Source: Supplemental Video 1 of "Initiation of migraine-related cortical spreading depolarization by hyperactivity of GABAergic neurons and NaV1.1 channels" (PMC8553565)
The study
The authors study how cortical spreading depolarization/depression (CSD), a phenomenon linked to migraine aura, may start. They use acute mouse brain slices, in vivo recordings and a computational model, and manipulate the sodium channel NaV1.1 and GABAergic neurons.

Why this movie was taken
It tests bath application of 10 nM Hm1a, a spider toxin that enhances NaV1.1, on large coronal slices from mice 4 to 6 weeks old (genotype of these slices not stated). Imaging is label-free intrinsic optical signal (transmitted light, 4x objective), with no fluorescent marker. Two representative slices are shown: upper row (b1) includes neocortex, hippocampus, dorsal striatum, globus pallidus and thalamus; lower row (b2) includes neocortex, dorsal striatum, globus pallidus and thalamus. Left: raw image; right: the same field processed to highlight changes in the optical signal. The pipette in the upper slice is the extracellular field potential electrode. The printed clock runs from 00:00 to 00:37 (taken as min:sec); its zero relative to toxin application is not stated. No scale bar is visible in the frames supplied.

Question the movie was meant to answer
Does the optical signal change in slices exposed to Hm1a and, if so, when, in which regions, and how does any change evolve over time?

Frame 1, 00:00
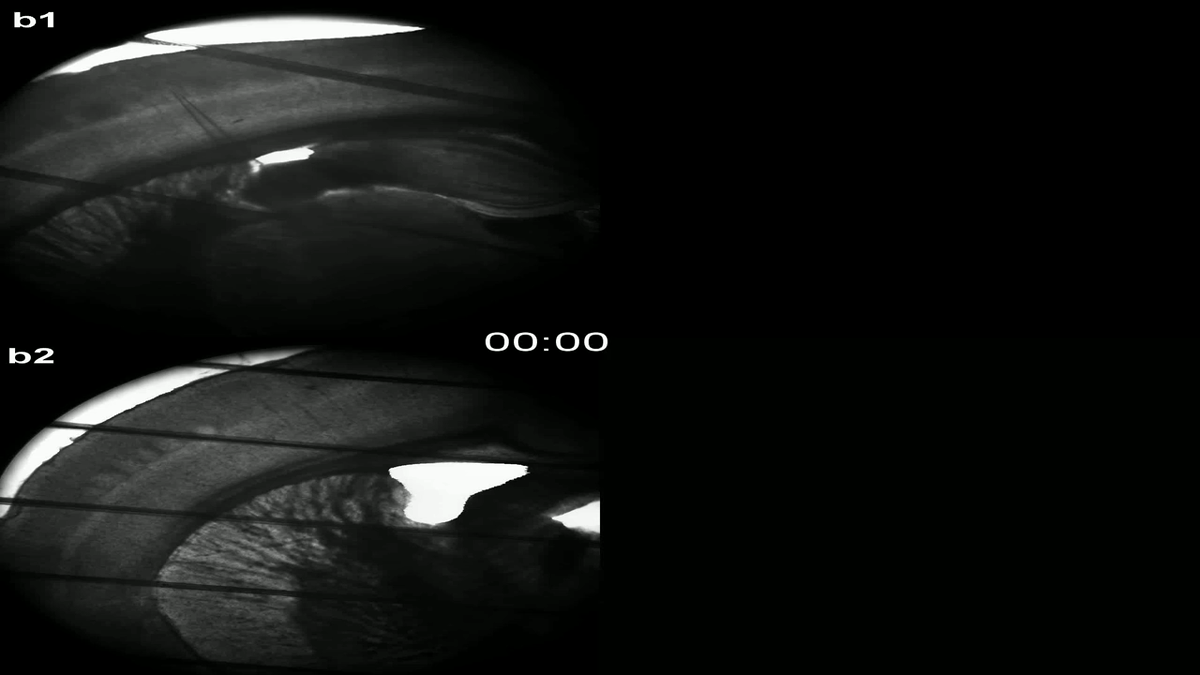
Each slice keeps neocortical circuits beside deeper nuclei: the cortex arches over the dark corpus callosum, whose myelin scatters transmitted light, and beneath it the striatum is streaked by myelinated fibre bundles. Both slices reach thalamus; the upper one adds hippocampus, and its field electrode rests in neocortex. In these circuits, glutamatergic neurons excite one another while GABAergic interneurons restrain them. Many interneurons, especially fast-spiking ones, rely on NaV1.1 to fire at high rates. Hm1a is known to enhance persistent sodium current and to raise firing in fast-spiking cortical GABAergic cells (PMC8345895). The striatum and pallidum are themselves rich in GABAergic neurons, which makes regional comparison informative.

The experiment asks whether this drive merely strengthens inhibition or tips tissue into spreading depolarization. Intense firing releases potassium; if neuronal and glial clearance is outpaced, neurons depolarize together, ion gradients collapse and water enters cells. The resulting swelling changes light scattering, which is what the intrinsic signal would report.

For now the tissue shows no sign of such an event: cortical layers and striatal bundles look intact, apart from a small darker patch in the upper slice's middle cortical layers, lateral to the electrode. The processed fields are blank for both slices. That fits a quiescent baseline, although this may simply be the reference frame, and subthreshold firing could go undetected.

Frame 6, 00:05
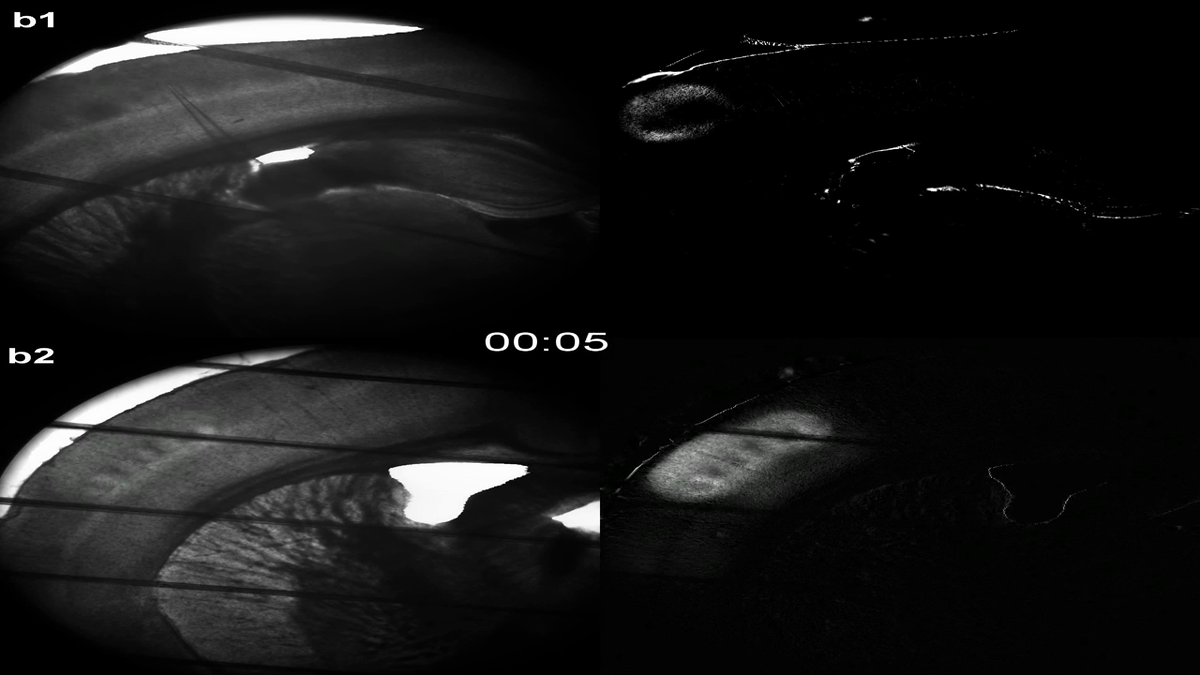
Neocortex in both slices is now entering what is probably spreading depolarization, while striatum, pallidum, thalamus and hippocampus show no comparable response. In the lower slice, a faint, broad patch of superficial and middle cortex responds by 00:01. By 00:03 two brighter foci stand out within it, and by 00:05 they have merged into a strong zone, with deep layers responding weakly. More lateral cortex also brightens very faintly from about 00:03. This sequence suggests a hyperactive region loading the extracellular space with potassium until local clearance fails and cells depolarize and swell together. The toxin would then be igniting cortex rather than simply calming it, perhaps through overdriven interneurons, though the optical signal cannot identify the cell type.

The upper slice ignites just as early: unprocessed lateral cortex brightens locally by 00:01, then a surrounding arc closes into a ring. The core responds first but levels off by about 00:03, at under a tenth of its resting brightness, while the rim keeps rising. It is therefore a weakly responding origin, not tissue turning darker. Ignition lies more than half a cortical thickness from the electrode tip, arguing against puncture injury. Thin lines at tissue borders probably reflect slight movement.

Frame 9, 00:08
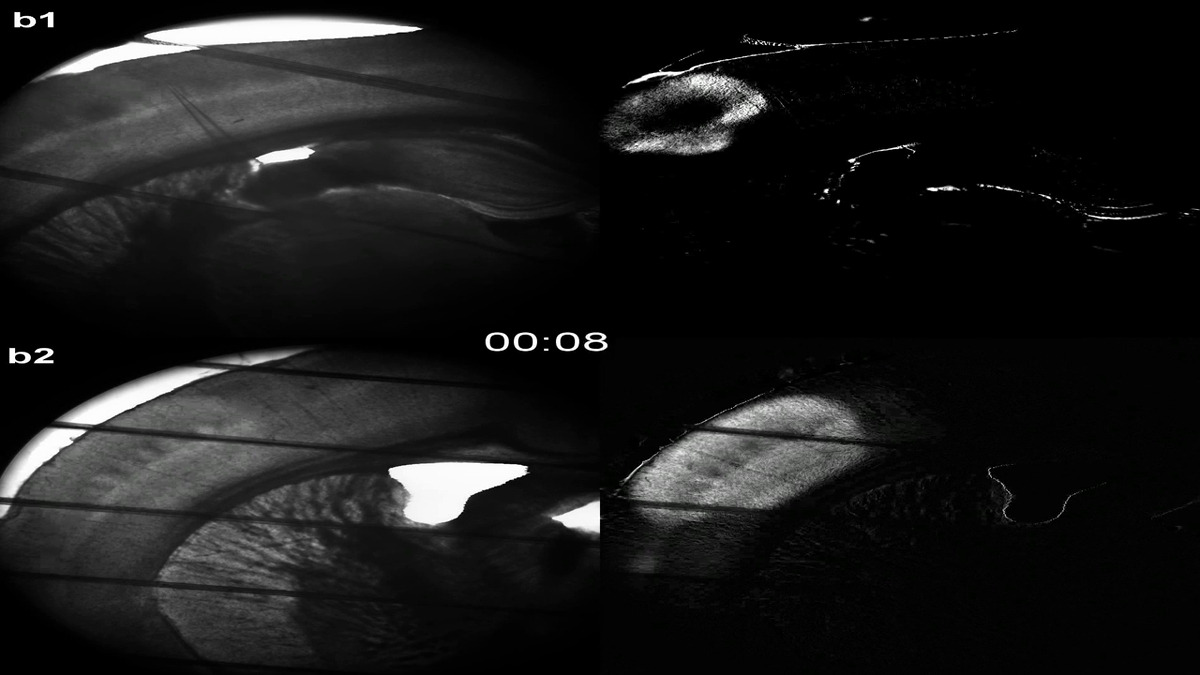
Cortical spreading depolarization is now propagating in both slices. The upper ring widens continuously and its front intensifies, especially on the side facing the electrode, though it has not reached the tip. Its core stays faint but above its resting brightness, so the cells that responded first still hold a small optical change while the front outside them swells strongly. In the lower slice, the active zone extends both ways along the cortex and fills deep layers down to the corpus callosum, where it stops.

The fronts cover roughly a quarter to a third of the cortical thickness in three seconds, after allowing for the horizontal stretch of the displayed slices. If that thickness is about 1 mm, this early expansion runs at about 5 mm per minute, near the range expected for spreading depolarization. Potassium and glutamate released at the edge probably depolarize neighbouring neurons, so spread may no longer depend on the initiating cells.

More lateral cortex below the main zone has brightened gradually across its width since 00:03, and by 00:08 a small spot within it stands out, perhaps as a second focus. Faint striatal streaks follow the fibre bundles, probably reflecting displacement; neither striatum nor hippocampus shows a comparable wave.

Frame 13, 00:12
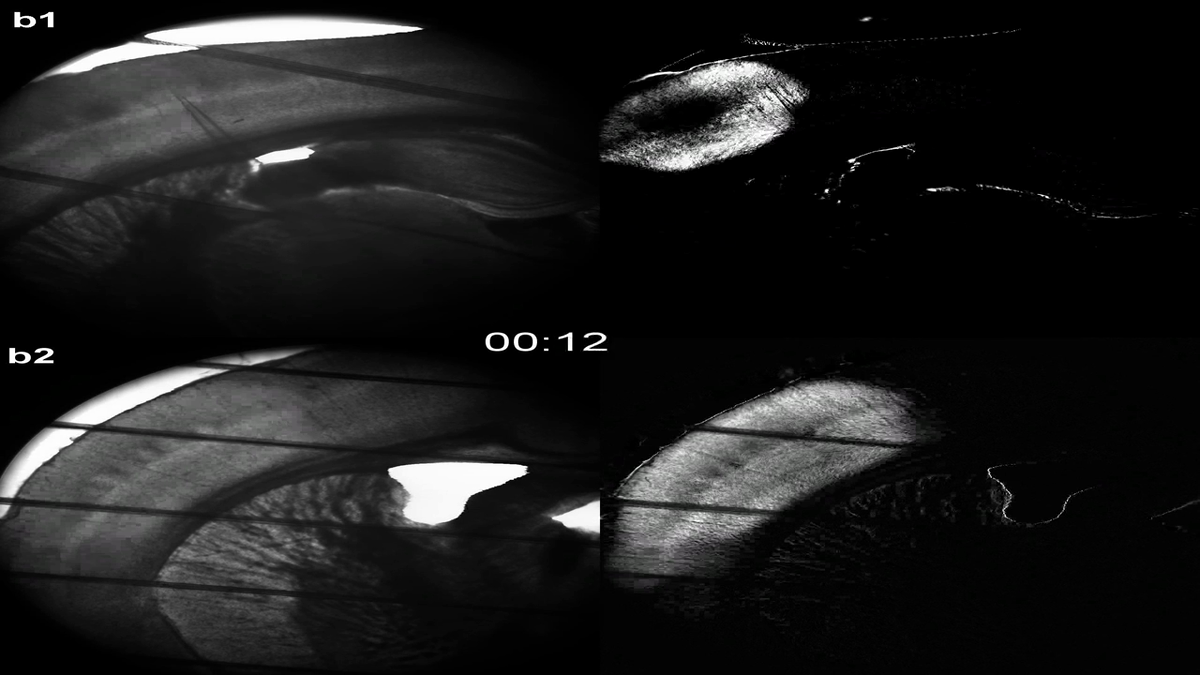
Spreading depolarization keeps recruiting cortex in both slices, and its confinement to grey matter is clearer. Each front advances medially by about 0.3 cortical thicknesses in four seconds, several millimetres per minute if cortex is about 1 mm thick. In the lower slice, the wave fuses laterally with the weak second focus by about 00:11, so apparent spread there may combine propagation with local ignition. The tissue behind stays bright, consistent with swelling that outlasts the passing front.

In the upper slice, the front fills the notch on its deep side and descends toward the callosum. It also reaches the narrow end of the electrode at about 00:09 to 00:10, so a negative field-potential shift would be expected from then; no trace is shown here. The ring's weak core has widened slightly, far more slowly than the front. Unprocessed tissue there remains a little brighter than at rest, so the core is not undergoing an opposite scattering change. Cells at the origin, partly within the patch that was darker beforehand, may simply swell less.

Striatum remains without a wave; its faint bundle-shaped signal stays in place, fitting mechanical displacement. Myelin-rich callosum, with few neuronal cell bodies and synapses, probably sustains regenerative depolarization poorly.

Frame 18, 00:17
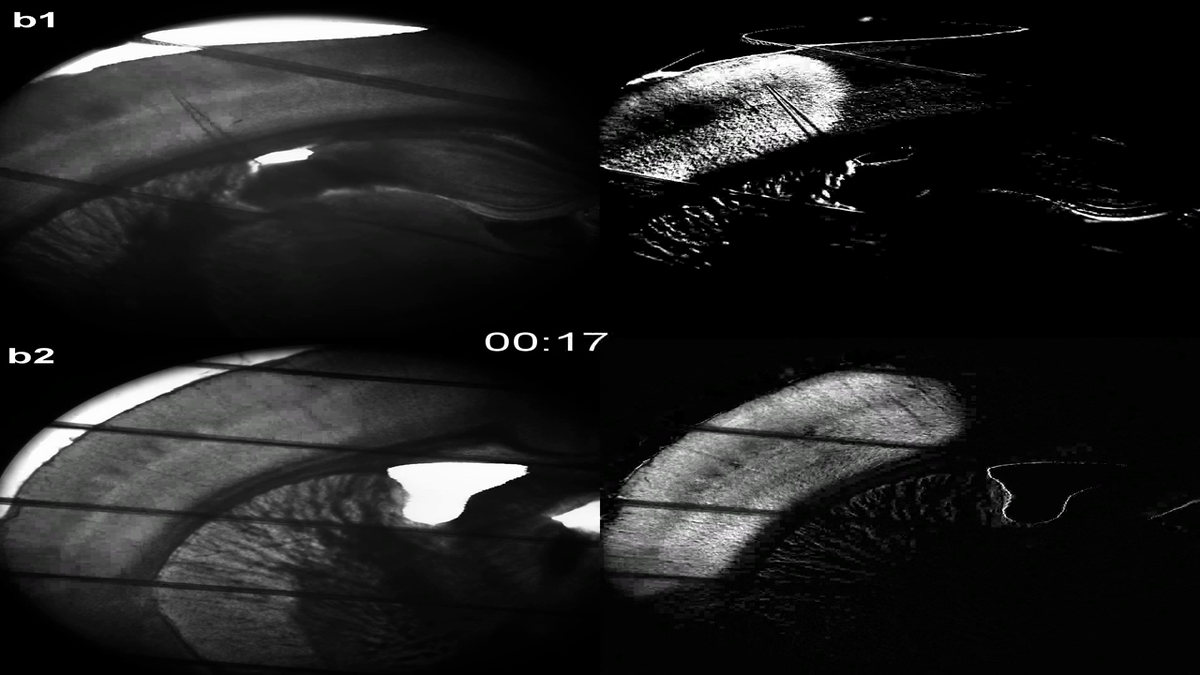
Spreading depolarization keeps travelling through neocortex in both slices, and the upper front has now moved well past the electrode, surrounding the deeper part of its shaft from about 00:14. That front advances roughly a third of a cortical thickness in five seconds, about 4 mm per minute if cortex is about 1 mm thick, and its deep edge stays along the callosum. The lower front gains about 0.3, slightly slower than before. Tissue just behind both fronts remains bright, suggesting that cells stay swollen while pumps and glia have yet to restore ion gradients.

Around the upper origin, however, the first-recruited middle and deep layers lose about a fifth of their processed signal by 00:16, and the weak core widens a little further. Because both changes precede the abrupt shift at 00:17, cells may be entering a later phase there, either shedding water or forming dendritic beads that scatter more light.

At 00:17, striatal bundles, hippocampal borders and inert holding threads light up together in the upper slice: this is a slice shift. The faint texture in cortex ahead of the front appears simultaneously, so neither is good evidence of new recruitment.

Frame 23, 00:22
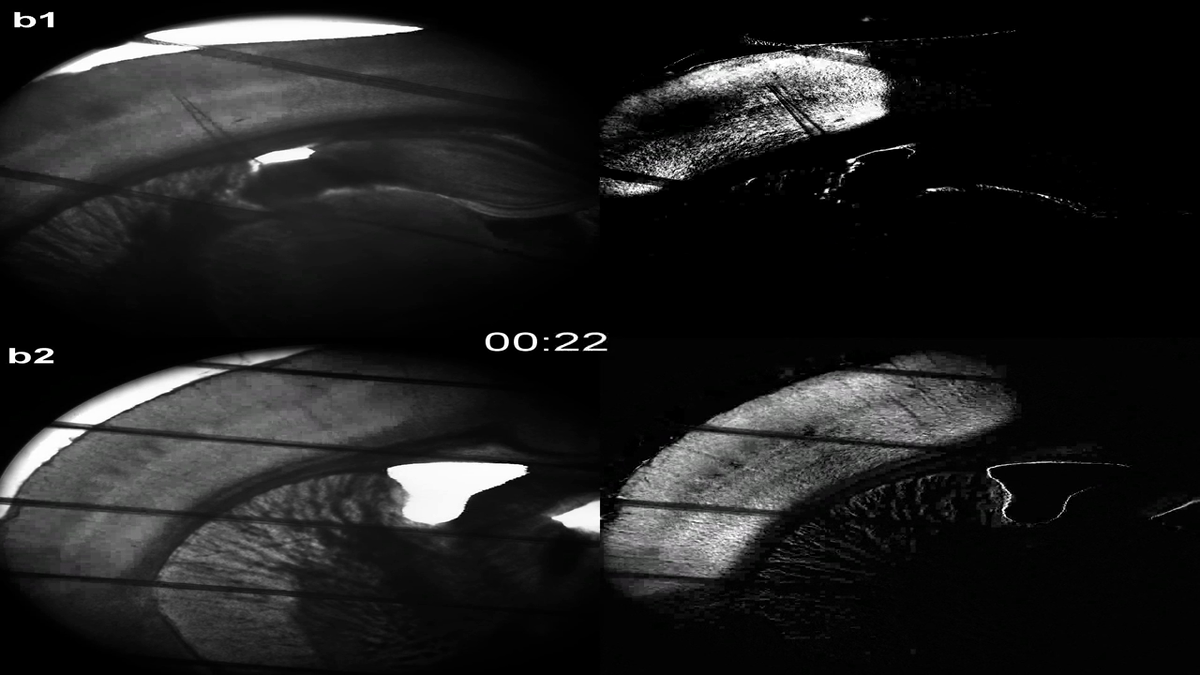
Spreading depolarization keeps recruiting medial cortex in both slices, probably as potassium and glutamate released at each front depolarize the next neurons. The upper front gains about 0.3 cortical thicknesses in five seconds and the lower about 0.35, so the lower wave no longer looks slower. The upper wave also spreads laterally: from about 00:19 it emerges beyond the holding thread in cortex overlying the striatum. In the lower slice, superficial layers near the pia also fill in behind the deeper leading edge, and the unprocessed cortex brightens with the wave, as expected if swelling cells scatter less light.

The lower wake dims while the wave still advances, by about a fifth in middle-to-deep layers but hardly at all near the pia. Cells there may be starting to restore ion gradients and volume, or dendritic beading, known from other slice work, may be raising scattering again (PMC5736969).

The striatal texture and the faint cortical signal ahead of the upper front largely vanish by 00:18, confirming a transient slice shift. The upper weak core looks broader from that moment; the shift may add to its apparent growth, so that step alone is not recovery. Striatum and hippocampus still show no travelling wave.

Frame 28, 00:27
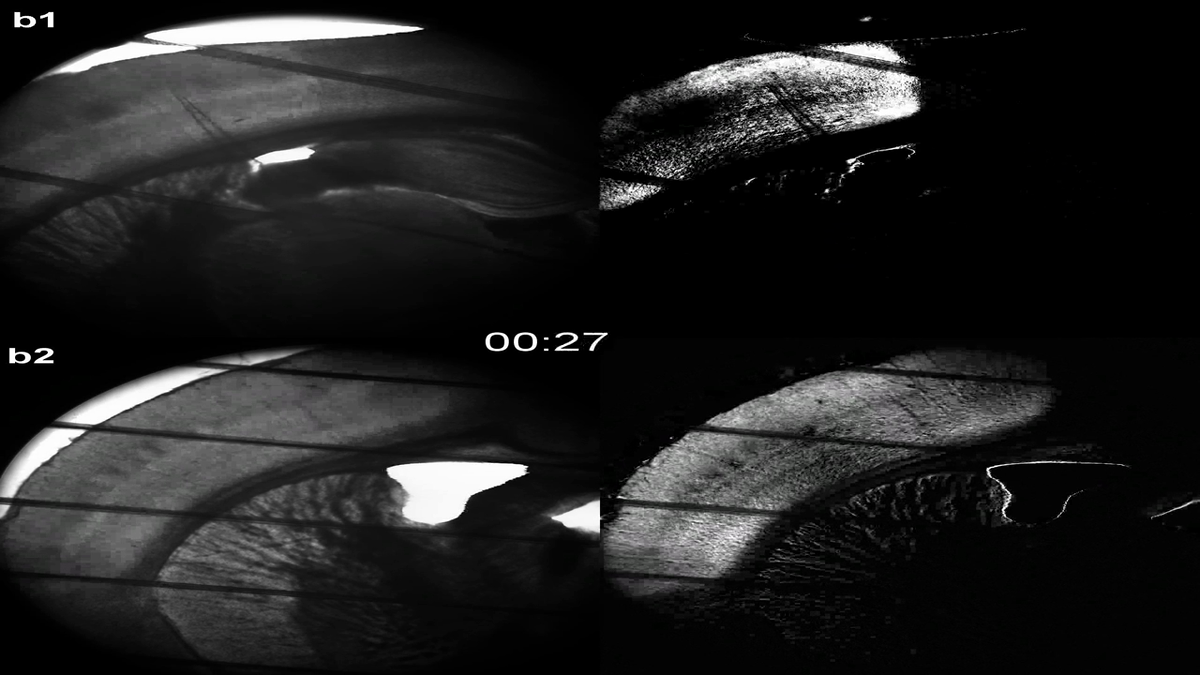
Spreading depolarization is still recruiting medial neocortex in both slices, while cells behind the fronts are changing state. Each front gains roughly a quarter of a cortical thickness in five seconds, somewhat less than in the preceding five. In the upper slice, superficial layers near the pia strengthen just behind the edge, so recruitment again spans the cortical depth, and the lateral limb above the striatum also brightens.

The upper wake dims progressively through the middle layers and around the electrode, by about a third in the processed signal, while the front stays intense. Because this dimming is gradual and the slice makes no new abrupt jump, a phase change behind the wave is more plausible than movement. Cells may be shedding water as pumps restore gradients, or beaded dendrites may be scattering more light; intensity alone cannot separate these. Slow drift may contribute, since the hippocampal border signal also fades.

The lower wake dims too, by nearly a fifth in middle-to-deep layers and very little near the pia. Unprocessed brightness falls by about a tenth in both deeper wakes, so the stronger contrast of the upper processed field exaggerates the difference between slices. Striatum, hippocampus and thalamus still show no travelling wave.

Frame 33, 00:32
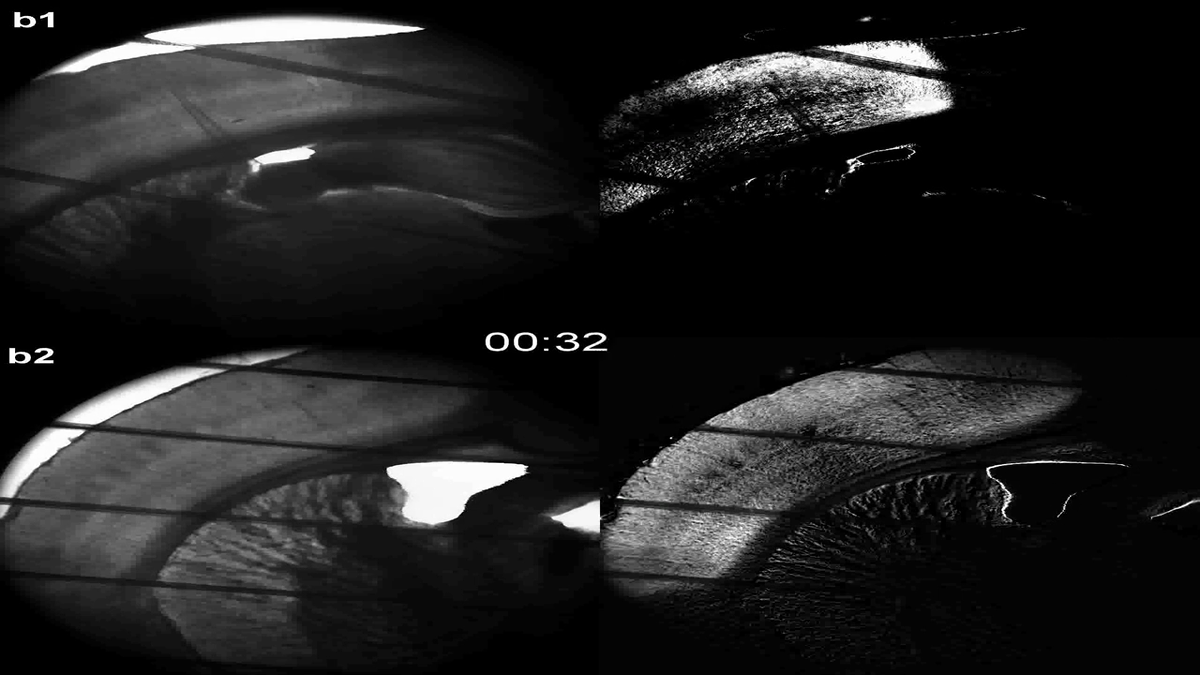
Spreading depolarization is still recruiting medial neocortex in both slices, while both wakes move further into their later phase. Each front gains only about 0.2 cortical thicknesses in five seconds, slower than at first, so each new zone probably still releases enough potassium and glutamate to ignite the next, but with less pace. Tissue may be less excitable medially; the lower front is also entering the dim field margin, where signal is harder to detect. The upper front's deep edge beside the callosum is the most intense, consistent with fresh swelling there.

Behind the upper front, middle layers keep dimming toward and around the electrode, and the lateral limb above the striatum now fades as well, as expected if cells begin to recover volume or dendrites bead. In the lower wake, middle-to-deep layers dim modestly while the superficial band barely changes. Fine texture changes in both slices together at 00:30, when a hippocampal border line appears and brightness drops slightly across both wakes; two separate slices changing at once suggests video encoding, so that step is neither recruitment nor recovery. No wave enters striatum, hippocampus or thalamus.

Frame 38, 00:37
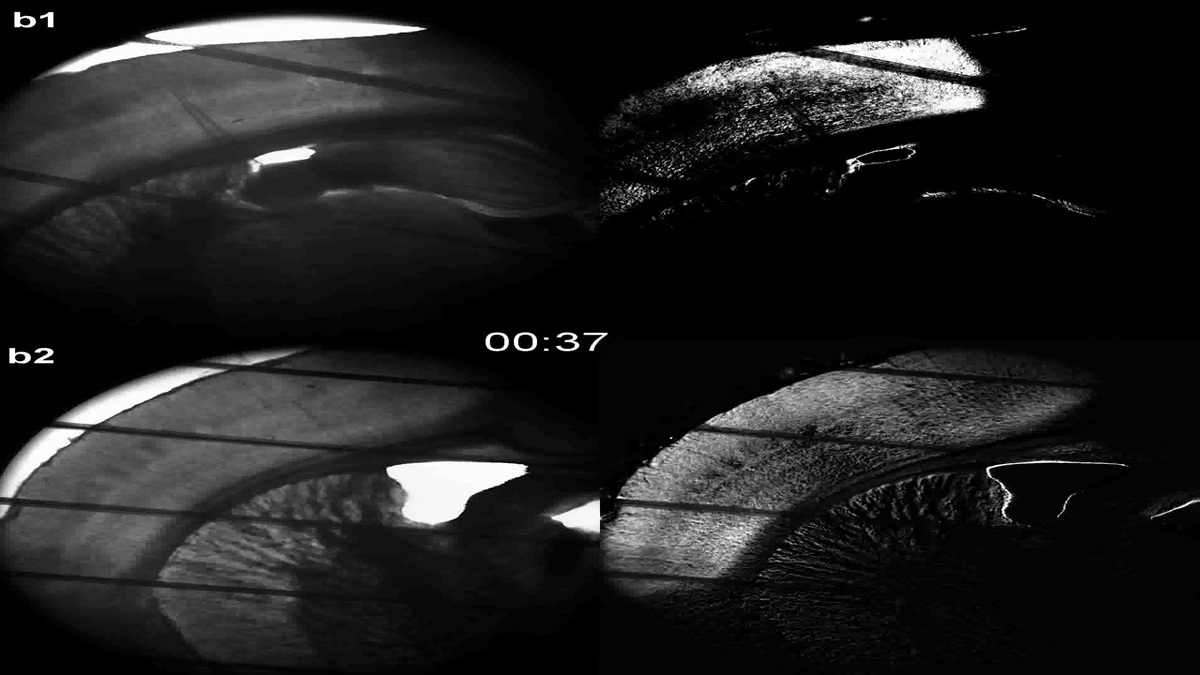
Spreading depolarization is still recruiting medial neocortex in the upper slice, where the front gains about another 0.2 cortical thicknesses in five seconds, or roughly 2.5 mm per minute if cortex is about 1 mm thick. Its edge remains bright from pia to callosum, with the deep side slightly ahead, so newly reached cells are probably still depolarizing and swelling together. Behind it, the middle layers dim a little further while a superficial band persists, suggesting that the later scattering phase differs between layers.

The lower front gains less than 0.1, but it now lies in the dim field margin, so true slowing cannot be separated from lost detection. Its wake is nearly steady over these seconds but shows the same layering: near the pia it keeps most of its peak signal, while middle-to-deep layers are down to about half. Superficial cells have therefore probably not recovered their volume; deeper ones may have partly done so, or their dendrites may have beaded.

The upper hippocampal border line strengthens but stays thin and fixed, fitting slight displacement rather than a wave. When the movie ends, the travelling response remains confined to neocortex, with no second wave. Without a toxin-free control here, the movie alone cannot prove that Hm1a ignited it, or through which neurons.

